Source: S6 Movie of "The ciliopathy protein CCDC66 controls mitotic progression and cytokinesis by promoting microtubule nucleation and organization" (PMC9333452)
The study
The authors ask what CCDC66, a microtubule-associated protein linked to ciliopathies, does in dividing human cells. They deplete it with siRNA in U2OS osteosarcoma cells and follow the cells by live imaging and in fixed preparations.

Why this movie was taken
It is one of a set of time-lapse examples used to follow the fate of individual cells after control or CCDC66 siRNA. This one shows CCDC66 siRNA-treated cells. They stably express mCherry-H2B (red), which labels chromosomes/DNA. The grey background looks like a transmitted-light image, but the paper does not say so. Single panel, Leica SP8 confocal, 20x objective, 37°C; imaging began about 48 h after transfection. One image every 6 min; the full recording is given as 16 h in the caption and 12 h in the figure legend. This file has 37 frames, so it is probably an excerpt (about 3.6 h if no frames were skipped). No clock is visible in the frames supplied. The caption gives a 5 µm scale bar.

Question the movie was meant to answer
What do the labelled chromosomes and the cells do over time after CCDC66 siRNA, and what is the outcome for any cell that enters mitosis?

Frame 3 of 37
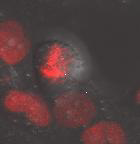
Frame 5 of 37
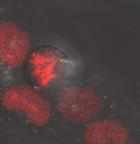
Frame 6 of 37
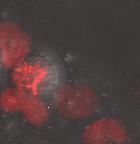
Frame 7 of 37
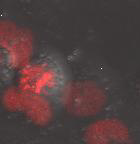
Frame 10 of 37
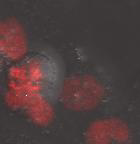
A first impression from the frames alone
Chromosomes form a tight plate-like bar early, then scatter: alignment may be lost rather than never reached. In frame 4 nearly all the mCherry-H2B chromatin lies in one compact bar. From frame 5 it broadens, and by frames 6 to 17 it is spread into arms, clumps and patches over much of the cell, with only partial bars returning (7, 14 to 17). A flat plate that only tilted should look like an even disc, not scattered pieces. Slow congression would give disorder first and a plate later. It is established that a plate can be lost when spindle poles split under kinetochore pulling, or when sister chromatids come apart during a long metaphase (cohesion fatigue). CCDC66 is known at spindle poles and on spindle microtubules, so pole splitting is a reasonable guess. This differs from a simple congression delay: the first alignment would be competent and its maintenance would fail. One cell, and the spindle is not seen.

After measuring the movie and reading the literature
Lined-up chromosomes scatter again before failed division
In one human cell treated to remove CCDC66, the chromosomes lined up in a compact bar minutes after mitosis began, then scattered for over an hour, and the cell left mitosis without dividing; the source paper shows this very cell and already reports that such line-ups can be lost.

No z-stack, spindle or cohesion label exists for this cell, so the cause cannot be tested. What can be checked is the order of chromosome shapes, in one cell.

That order holds. In the CCDC66-siRNA cell of S6 Movie the chromosomes form a bar at frame 4, one frame after the first mitotic figure, and are scattered by frame 6. At a fixed threshold, solidity falls from 0.87 to 0.50, then 0.26-0.34 in frames 9-11. Thresholds scaled to each frame give a smaller fall, 0.87 to 0.52-0.72, and raw red agrees (0.85 to 0.53-0.78). About 83 % or more of the H2B signal is in or near the bar. Broadening starts in frame 5, before contact with the two-lobed nucleus. The neighbouring cell forms a plate in frame 17 and separates in frame 18.

A plate that only turned should stay compact, as the second cell of S7 does at the same threshold (0.91-0.96). But that cell also gives 0.64-0.78 while congressing, so the number shows disorder, not its origin. Alignment was probably reached and lost; an edge view of an unfinished array remains possible. Chromatin partly regathers in frames 13-17, compacts in frame 18 and becomes a two-part nuclear mass without division.

Cohesion fatigue fits poorly, since it follows extended metaphase and scatter here starts 6-12 min after the bar. Earlier cohesion failure is not excluded. Spindle failure is the better guess: K-fibres are weaker, spindles are more often disorganized after drug washout, and CENP-W loss gives similarly fast scattering with pole fragmentation. Against pole splitting, metaphase centrosome width is unchanged. The cell carries about twice its neighbour's H2B, which marker expression could explain.

The finding is already in the source paper. Its text reports 'chromosome alignment followed by metaphase plate regression' and Fig 3A has a nonpersistent metaphase column. The frames at issue are printed as premature mitotic exit: bar at 6 min, scatter at 18 and 48 min. What is left is a small re-reading: the exit example lost its plate first.

Clear plate loss recurs in 1 of 5 other movies (S7), and fragmented scatter in none. S5's two cells formed no clear plate. The one control cell divides, but the shape measure fails in that movie, so its absence there rests on sight. H2B with tubulin and centrin in z-stacks every 1-2 min would separate the causes.

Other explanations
For what happened (with 0.8 for true loss):
1. Congression never completed, bar an edge view of a bent, ring or Y array (0.14): frame 3 has a bar with a foot and flank, one plane only. Against: most H2B is in the frame 4 bar.
2. Plate rotation (0.03): against, the pieces are scattered; fits S7 better.
3. Overlap or focus (0.03): broadening starts in frame 5, before contact; overlap does affect later sums.
For the cause, if alignment was lost (spindle geometry 0.5):
4. Early cohesion failure before or at mitosis (0.15): PARP inhibition gives chromatid scattering after a correct plate, including U2OS. Not excluded; chromatids are not resolved.
5. Cohesion fatigue after long metaphase (0.07): against, scatter begins 6-12 min after the bar, while published scattering follows extended arrest, on average at least twice the normal mitotic time.
6. Unstable kinetochore fibres with two intact poles (0.2): supported by Fig 4D, and by normal pole width in Fig 4A.
7. Other or unrelated failure (0.08): controls also fail, less often (Fig 3C, S3C); one cell cannot show that CCDC66 loss caused it.

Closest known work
Nearest: PMC9333452 (source; opened by passages and figures): same phenomenon and same cell; it classes this cell as premature exit and gives no cause for the loss.
PMC4198083 (opened by passages): CENP-W depletion in H2B/tubulin HeLa cells; bipolar spindles, then scattering (76 % within 44 min of NEBD) and pole fragmentation. Same fast order; different protein, and the spindle was imaged.
PMC3149067 (opened by passages): scattering with partial cohesion loss after extended metaphase; later onset; cells die or exit.
PMC5732777 (opened by passages): scattering after a correct plate under PARP inhibition, including U2OS; different cause and mostly death.
PMC6073210 and PMC3208627 (search abstracts only): pole splitting after ADD1 loss; multipolar mitosis in tetraploid cells.
Left as new: only that the paper's exit example itself passed through plate loss.

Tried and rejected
Rotation: disfavoured by same-threshold solidity against S7. A first comparison of fixed-threshold values here with relative-threshold values in S7 was unfair and is replaced. Transmitted-light overlay as the cause of low solidity: it does break the measure in S3, but the main cell's change persists in raw red. Chromatin leaving the plane at frame 4: at most about 17 %. Repeated frames: none. Summed H2B after frame 6: contaminated by overlap. Threshold 120 aspects in frames 9 and 11: single bright specks, discarded. DNA doubling: kept only as a hint. Recurrence in S5: no clear plate when measured frame by frame.

